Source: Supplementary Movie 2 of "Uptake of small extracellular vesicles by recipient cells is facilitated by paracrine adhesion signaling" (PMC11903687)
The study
The authors add sEVs released by human tumour cells to normal human cells, and combine tracking of single vesicles with super-resolution imaging of living cell membranes to study how vesicles enter.

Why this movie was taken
It compares vesicle positions with one type of membrane invagination. The recipient is a living PZ-HPV-7 cell (normal human prostate epithelium), imaged by TIRF at its basal membrane. Green: PALM reconstruction of CAV1-mEos4b, a caveolae marker. Magenta: single PC-3 prostate cancer sEVs carrying CD63-Halo7 labelled with SF650T, shown as ordinary, not super-resolved, images. Single merged panel. Both channels were recorded at 200 frames/s; each green image pools 1002 raw frames (about 5 s) in a window moved 30 ms per step, while magenta is averaged over 30 ms. Replay is at 30 Hz. No clock is printed; the scale bar length is not given. A yellow arrowhead added by the authors is not explained in this movie's caption.

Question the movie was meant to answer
Where are the vesicles relative to the caveolin-1 structures, and does this change over time?

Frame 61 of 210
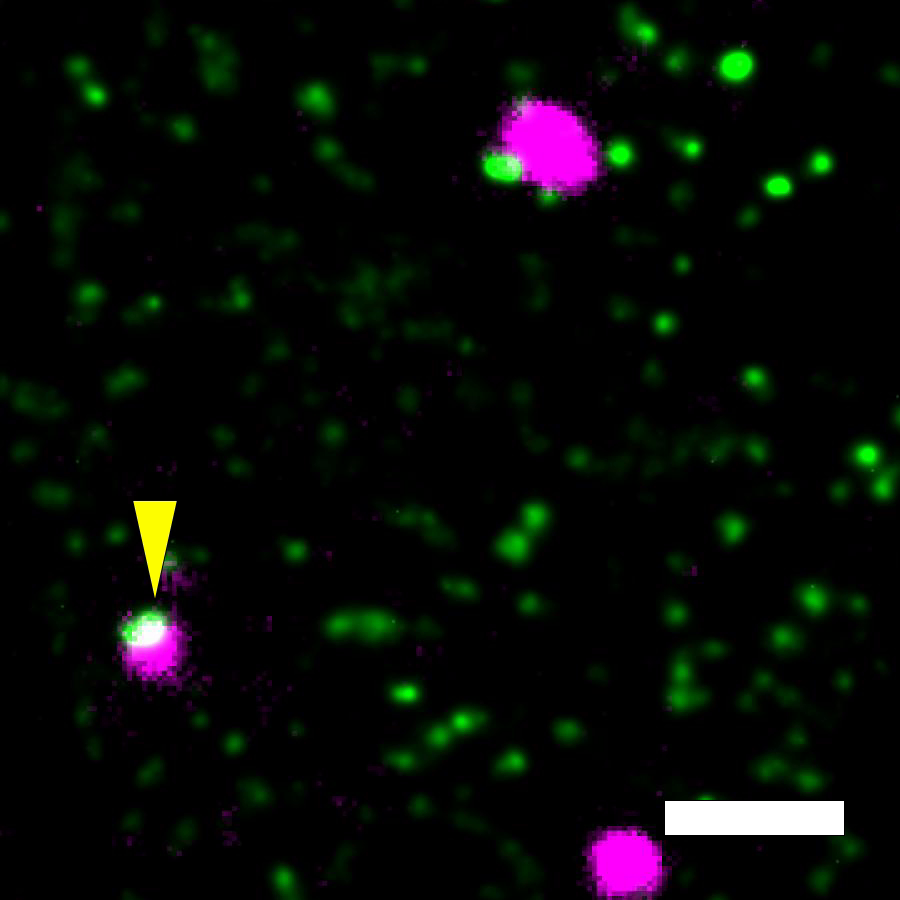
The basal plasma membrane of this living prostate epithelial cell carries many CAV1 assemblies, with a few tumour-derived sEVs at or close to it. In caveolae, CAV1 oligomers work with cavins to shape cholesterol-rich membrane into relatively stable flask-like pits 50-100 nm wide (PMC4921483) that buffer membrane tension; only some pinch off. In other work PC-3 sEVs averaged about 70-80 nm (PMC12042775), as wide as a caveola, so fitting inside one is not a given. The experiment asks whether vesicles settle at these sites, which could lead to uptake, or merely pass them.

CAV1 forms compact puncta, probably caveolae or small clusters, alongside fainter elongated patches that may be looser scaffolds or structures that moved during the 5 s pooling. Of three prominent CD63-Halo7 signals, the one at the arrowhead partly overlaps a strong CAV1 punctum, but its centre lies about 0.2 µm away (the title card gives the bar as 2 µm), more than a vesicle radius plus a caveola radius. A much fainter CD63-Halo7 patch lies beside a smaller CAV1 punctum roughly 0.8 µm off. The largest signal touches a CAV1 punctum only at its blurred rim, about 0.55 µm from its centre, and is broad enough to be several clustered vesicles. The third has no obvious CAV1 partner. Overlap of blurred spots therefore does not mean contact, and one frame cannot show internalization.

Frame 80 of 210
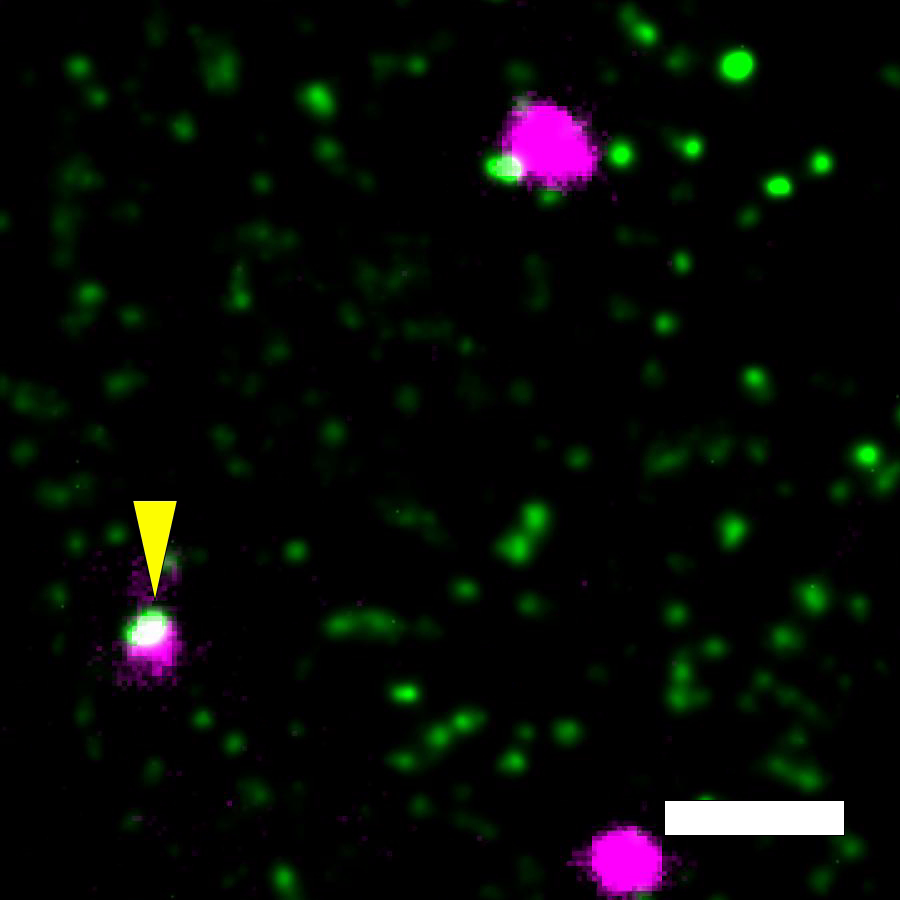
All three sEVs stay held over this roughly 0.6 s. A freely diffusing particle of about 100 nm would typically wander micrometres in that time, so these are probably bound; in other work PC-3 sEVs adhered mainly through integrins to laminin (PMC12042775), though glass beneath the cell is also possible. The sEV at the arrowhead stays off-centre but creeps toward its strong CAV1 punctum, the gap between centres narrowing from about 190 to 160 nm. The third sEV stays within 10-15 nm, about the measuring error, so the small approach of the first is probably real. The faint CD63-Halo7 patch beside the smaller neighbouring punctum persists too.

The largest sEV keeps its CAV1 punctum at the rim. The third gains only a weak CAV1 patch at its lower edge, where the view ends, still too far from its centre to be holding it, so being held does not appear to require CAV1.

The sEV positions are sampled afresh every 30 ms, whereas successive CAV1 images here share almost 90% of their raw frames, so the apparent stability of CAV1 is weaker evidence. The pairing persists and tightens slightly, but nothing shows wrapping, pinching off or entry.

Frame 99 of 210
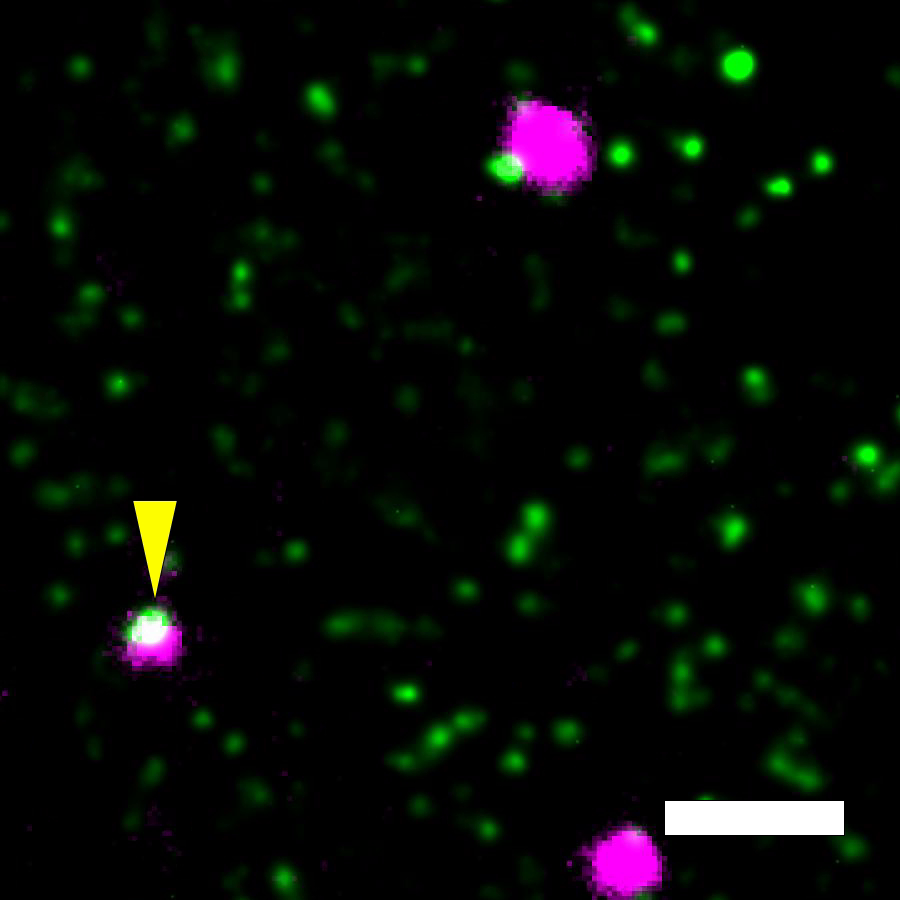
The three sEVs remain held for another 0.6 s or so, making more than a second in all, which favours stable attachment over a brief encounter. The sEV at the arrowhead keeps its off-centre overlap with the strong CAV1 punctum, about 140-150 nm between centres; its dim fringe fluctuates, but the pair neither separates nor becomes clearly concentric, so the earlier approach has slowed. The vesicle is still beside or partly over this CAV1 site.

Elsewhere, a few faint CAV1 patches become more compact or brighter, and the CAV1 signal just below the largest sEV falls by about half. Only about 11% of the pooled raw frames were replaced, so bursts of mEos4b localizations entering or leaving the window could explain this as well as caveolae assembling or moving. The third sEV gains a second faint CAV1 signal, at its upper edge, which strengthens steadily through the interval. It lies about 0.3 µm from the vesicle's centre, so it would need to persist and come closer before it counts as recruitment.

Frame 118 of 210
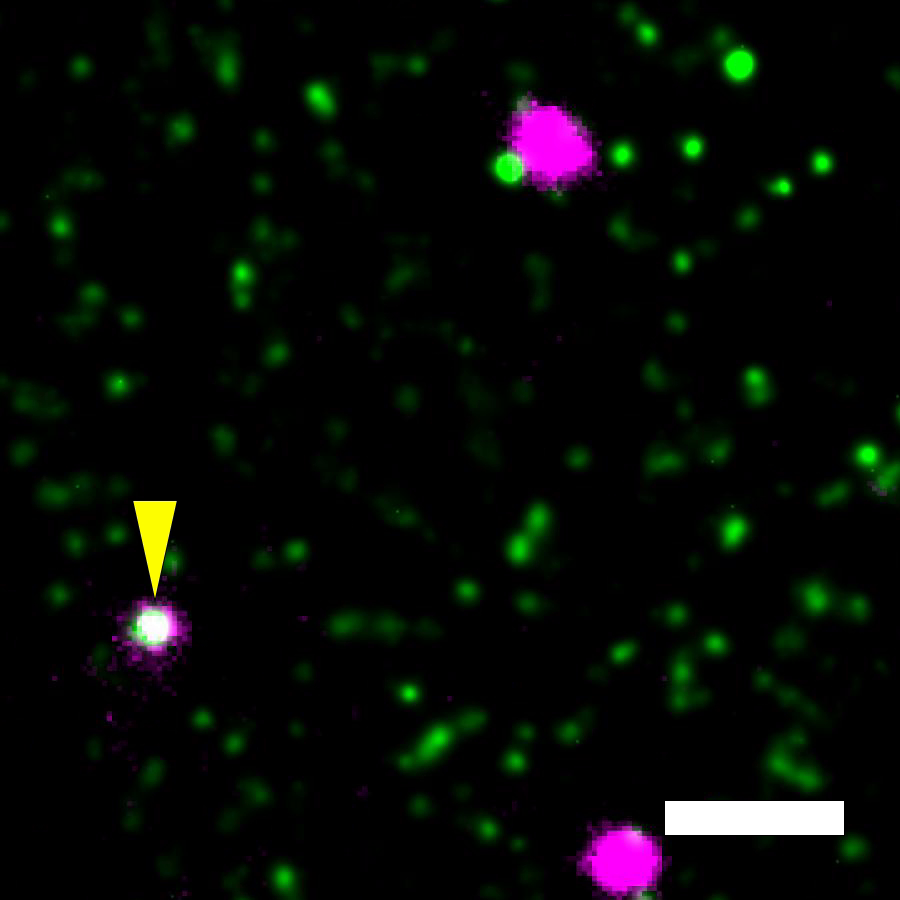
The sEV at the arrowhead comes into closer register with its CAV1 punctum, the gap between centres shrinking over this roughly 0.6 s from about 140 to 70 nm, and the vesicle surrounding the punctum almost evenly by the end. The vesicle moves about 100 nm toward the site while the pooled CAV1 centre shifts only about 30 nm and rounds up, so most of the change comes from the vesicle, as if it were tethered but able to shift or roll locally. The third sEV does not move, so this is not drift of the cell or stage, and the shift is several times the measuring error. The vesicle could be exploring the membrane around a caveola or being drawn toward it; the gap is now small enough for the two to touch. Alignment in this plane still cannot distinguish a vesicle resting over a caveola from one inside it.

Its CD63-Halo7 signal dims to about two-thirds of the starting level during the approach, but the largest sEV dims as well without moving closer to CAV1, so dye loss is a simpler reading than movement away from the glass.

The largest sEV still has a CAV1 punctum at its rim without becoming centred on it, so closer alignment is not shared by all bound vesicles. The third sEV keeps only a faint overlap at its upper edge.

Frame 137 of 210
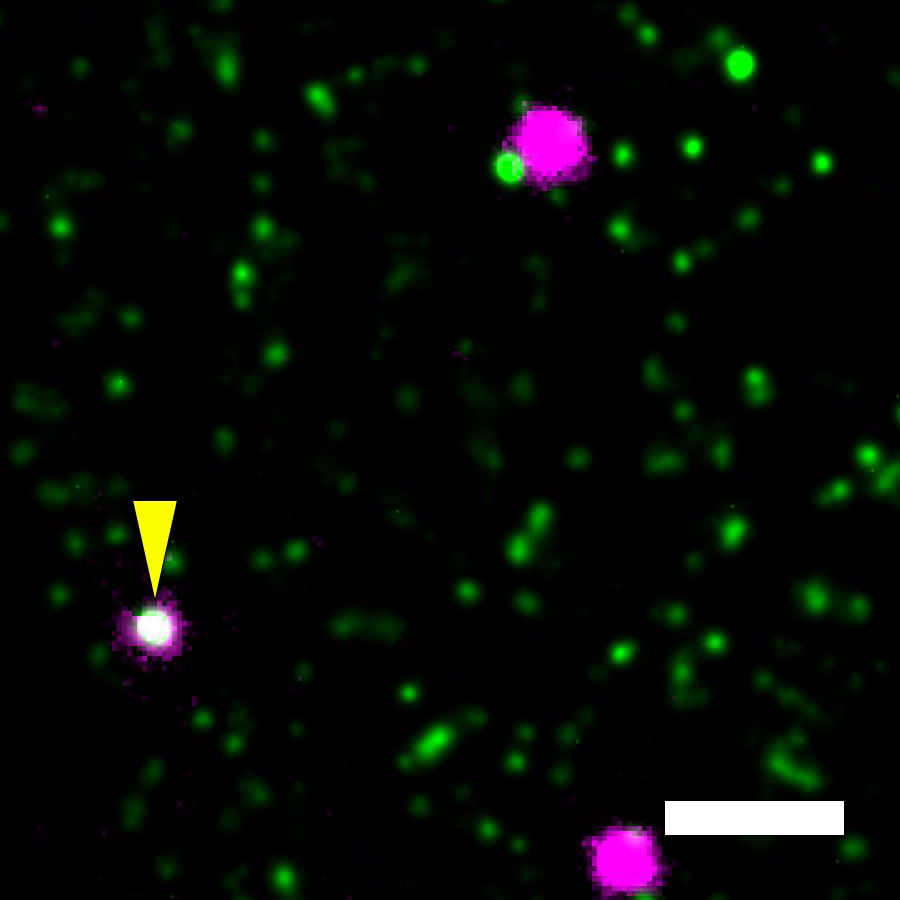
The sEV at the arrowhead keeps its closer register with the CAV1 punctum for roughly another 0.6 s, the centres now only about 40-50 nm apart. Its fringe still varies from side to side and its signal weakens briefly partway through, but it neither returns to a lasting offset nor leaves. This makes a momentary chance alignment less likely and fits a vesicle tethered at, or confined around, a caveola. Whether it sits above, beside or within the pit remains unresolved.

The largest sEV still has its CAV1 punctum at the rim, and the third keeps its faint edge overlap, so close centring remains particular to one vesicle.

To the right of the largest sEV, a compact CAV1 punctum that was already fading loses about three-quarters of its remaining signal, most of it within roughly 0.4 s. A structure that had been localized evenly and then left would fade over about 5 s, so a group of mEos4b localizations ageing out of the window is more likely than a caveola pinching off. Over the same interval a patch below and to the right of that sEV roughly doubles in signal as localizations accumulate, which could be CAV1 assembling there or simply more photoconversion.

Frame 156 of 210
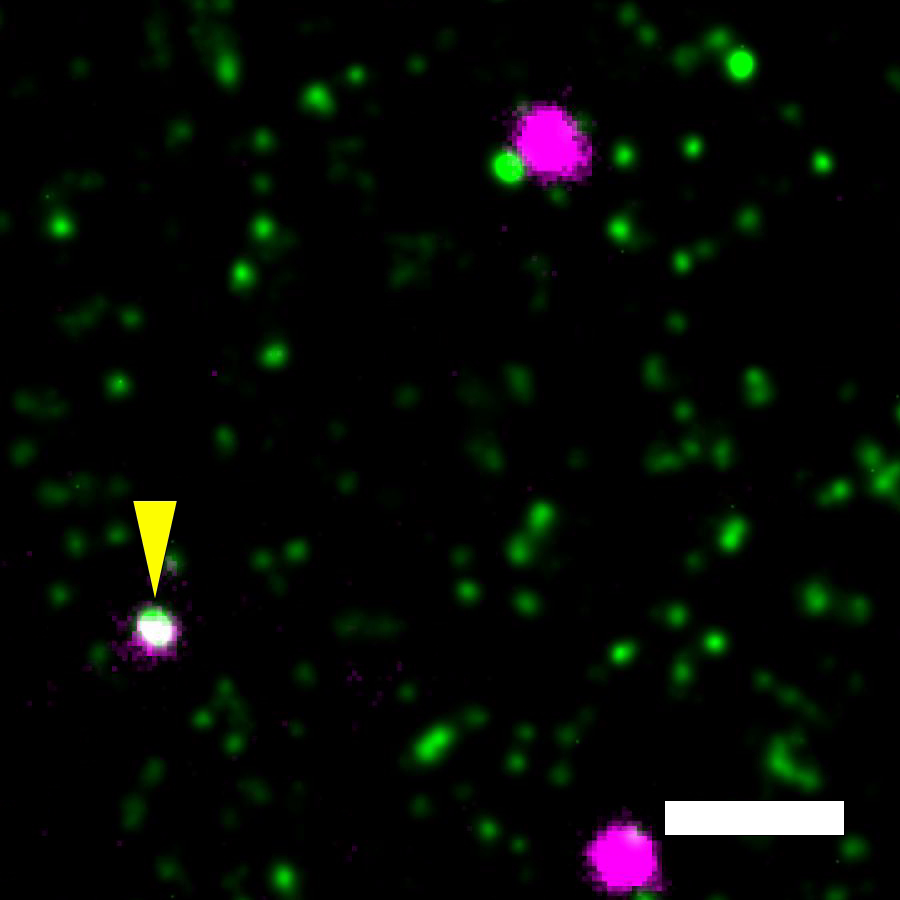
The sEV at the arrowhead stays at its CAV1 site but starts to lose the near-concentric register. It comes closest early in this interval, about 25-30 nm between centres, then over the last 0.2 s or so sits about 50 nm toward the lower side, exposing the CAV1 punctum's upper edge while the pooled punctum moves little. The closer alignment was therefore reversible, which weakens the idea of steady drawing-in and favours a tethered vesicle jiggling around a caveola.

Its CD63-Halo7 signal is now about half that at the start, while the largest sEV has lost a third and the third sEV little. Shared dimming points partly to dye loss, though movement within the TIRF field could add to it. The faint CD63-Halo7 patch beside the smaller CAV1 punctum above keeps flickering into view. It has been there from the beginning and was stronger then, while the main vesicle stayed 0.7-0.9 µm away, so a second, dim vesicle is more likely than excursions of the main one or transfer between caveolae.

The other two sEVs stay bound with their edge contacts unchanged. Nothing yet indicates entry through CAV1 sites.

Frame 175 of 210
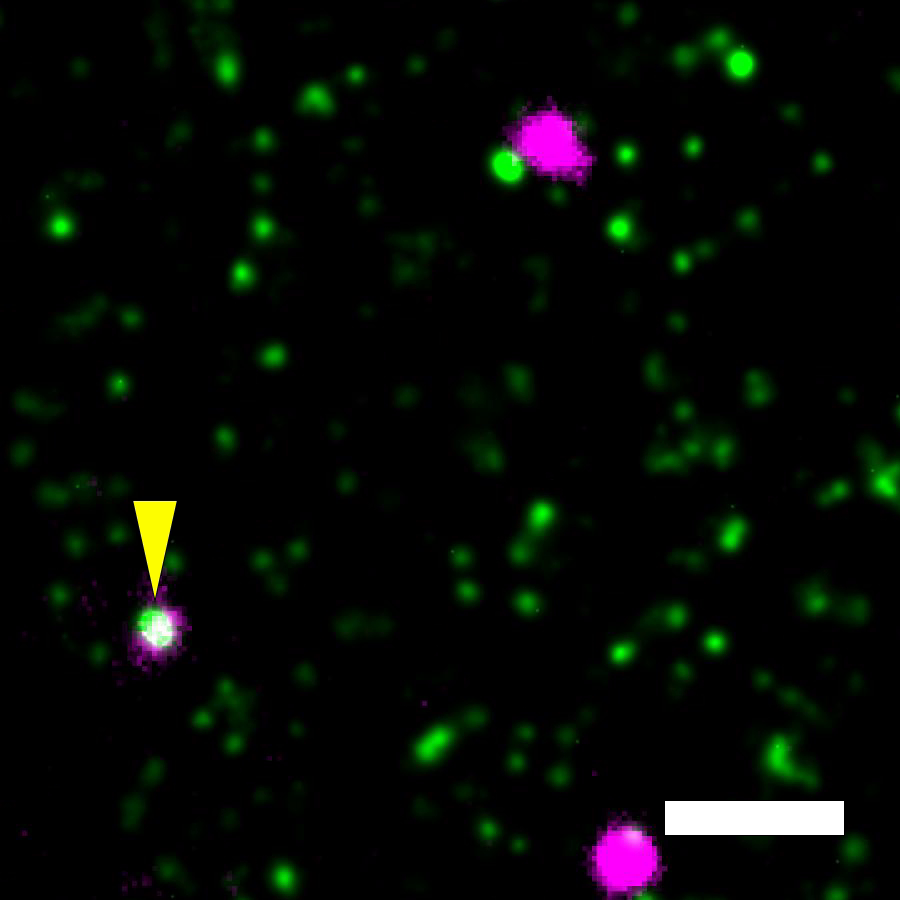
The sEV at the arrowhead remains tethered at its CAV1 site but drifts a little further off-centre over this roughly 0.6 s, from about 50 to 85 nm between centres. It passes close to centred midway, dims and spreads unevenly, then ends nearer the punctum's lower side, leaving its upper-left edge exposed. The direction of the offset changes little beyond frame-to-frame noise, so this is a slow separation on one side rather than circling, and it argues against progressive capture. The faint signal beside the neighbouring punctum above still flickers, visible shortly before the end and absent in the last frame, as expected for a source close to the detection limit.

About two-thirds of the raw frames behind the CAV1 image have been replaced since the first note, yet the punctum persists, as expected for a stable caveola or cluster. It is not fixed, however: its pooled centre has shifted about 120 nm sideways and its long axis has turned, while the third sEV has not moved. Either the CAV1 structure moved locally or different members of a cluster were localized. The largest sEV changes outline slightly but keeps its CAV1 punctum at the rim; the third keeps its edge overlap, making a nearby CAV1 structure more plausible without showing recruitment. No entry is visible.

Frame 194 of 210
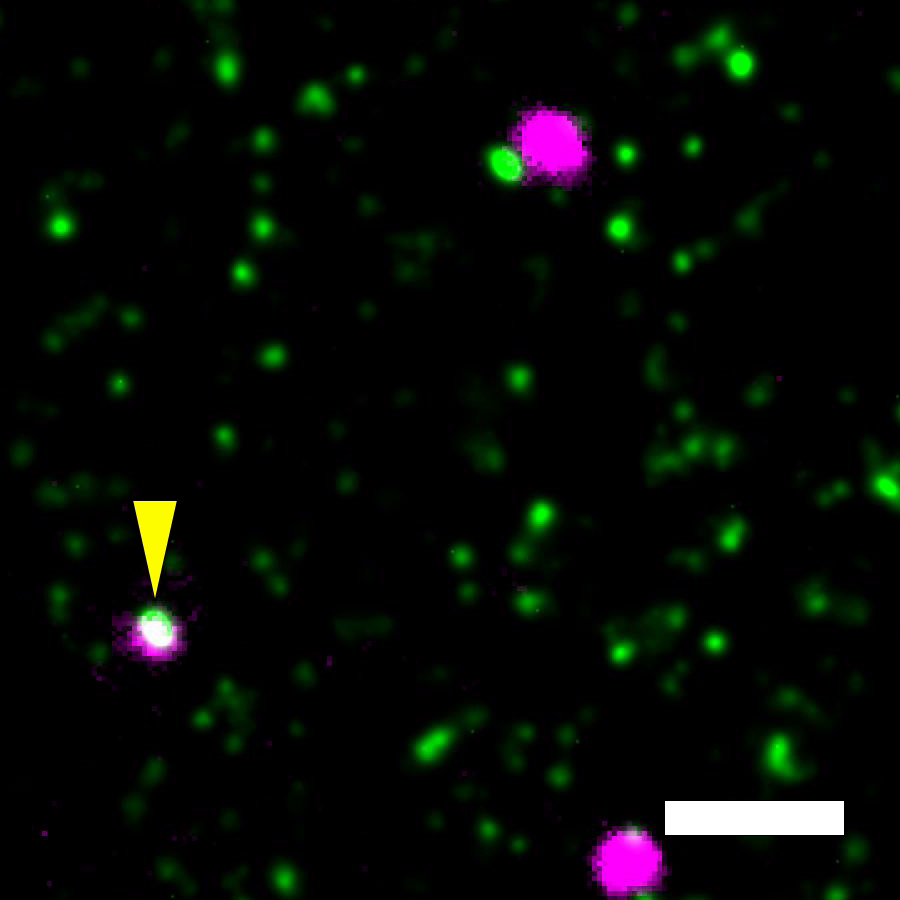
The sEV at the arrowhead remains confined at its CAV1 site but keeps easing away from its centre, the gap growing from about 85 to 120 nm over roughly 0.6 s. It lies mainly on the lower side of the punctum, with brief shifts to the right, and ends with the CAV1 upper edge exposed. A slow separation after a near-concentric spell suggests, tentatively, a tether beside the caveola rather than at its centre, and is the opposite of being drawn in. The CD63-Halo7 halo weakens midway, then recovers, and its overall level has held for about a second, so there is no progressive withdrawal from the TIRF field, as inward transport might produce.

The faint CD63-Halo7 patch beside the punctum above flickers on and off as before, still fitting a separate dim vesicle; it shows no transfer.

About 80% of the raw frames behind the CAV1 image have now been replaced since the first note, strengthening the case that this assembly is long-lived. The largest sEV regains a rounder outline beside its CAV1 partner, which becomes more oval, perhaps through changing localizations. The third sEV holds its place while the CAV1 signal at its upper edge strengthens slightly; no entry is visible.

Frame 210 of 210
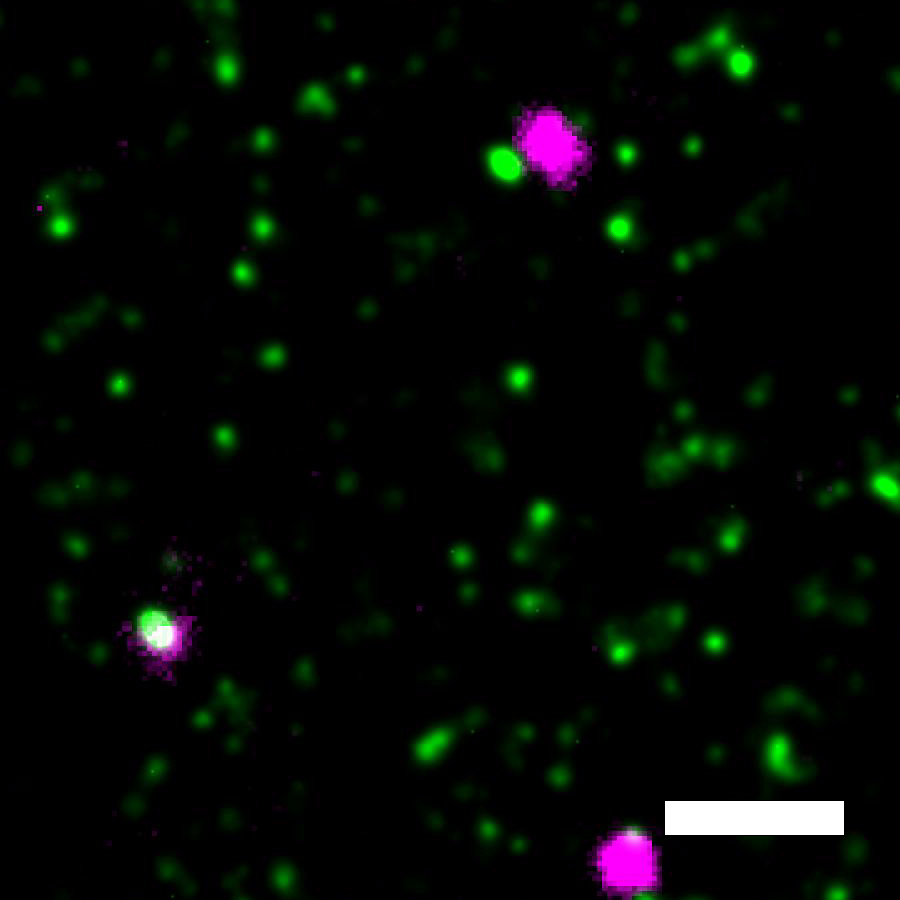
The sEV that carried the arrowhead remains tethered beside its CAV1 site to the end; removal of the authors' arrowhead does not mean the vesicle left. Over about 0.5 s it moves from the lower to the lower-right side of the punctum, still about 100-120 nm between centres, exposing the CAV1 upper-left edge. This strengthens the suggested off-centre tether and gives no sign of progressive capture.

Faint CD63-Halo7 signal reappears beside the smaller CAV1 punctum above while the main vesicle stays put, best explained by a second dim vesicle; transfer is not supported.

The largest sEV's outline turns irregular and overlaps its CAV1 partner less because its signal has fallen by about 40% since the start; the distance between them, about 0.54 µm, has hardly changed. The third keeps its edge contact at about 0.3 µm.

Almost 90% of the raw frames behind CAV1 have been replaced since the first note, about 4.5 s ago, so the main assemblies look stable. Only the arrowhead sEV has been close enough to touch its CAV1 structure, and then only for part of the time; the other two stay held a few tenths of a micrometre or more away. Uptake may need longer, and entry is not shown.

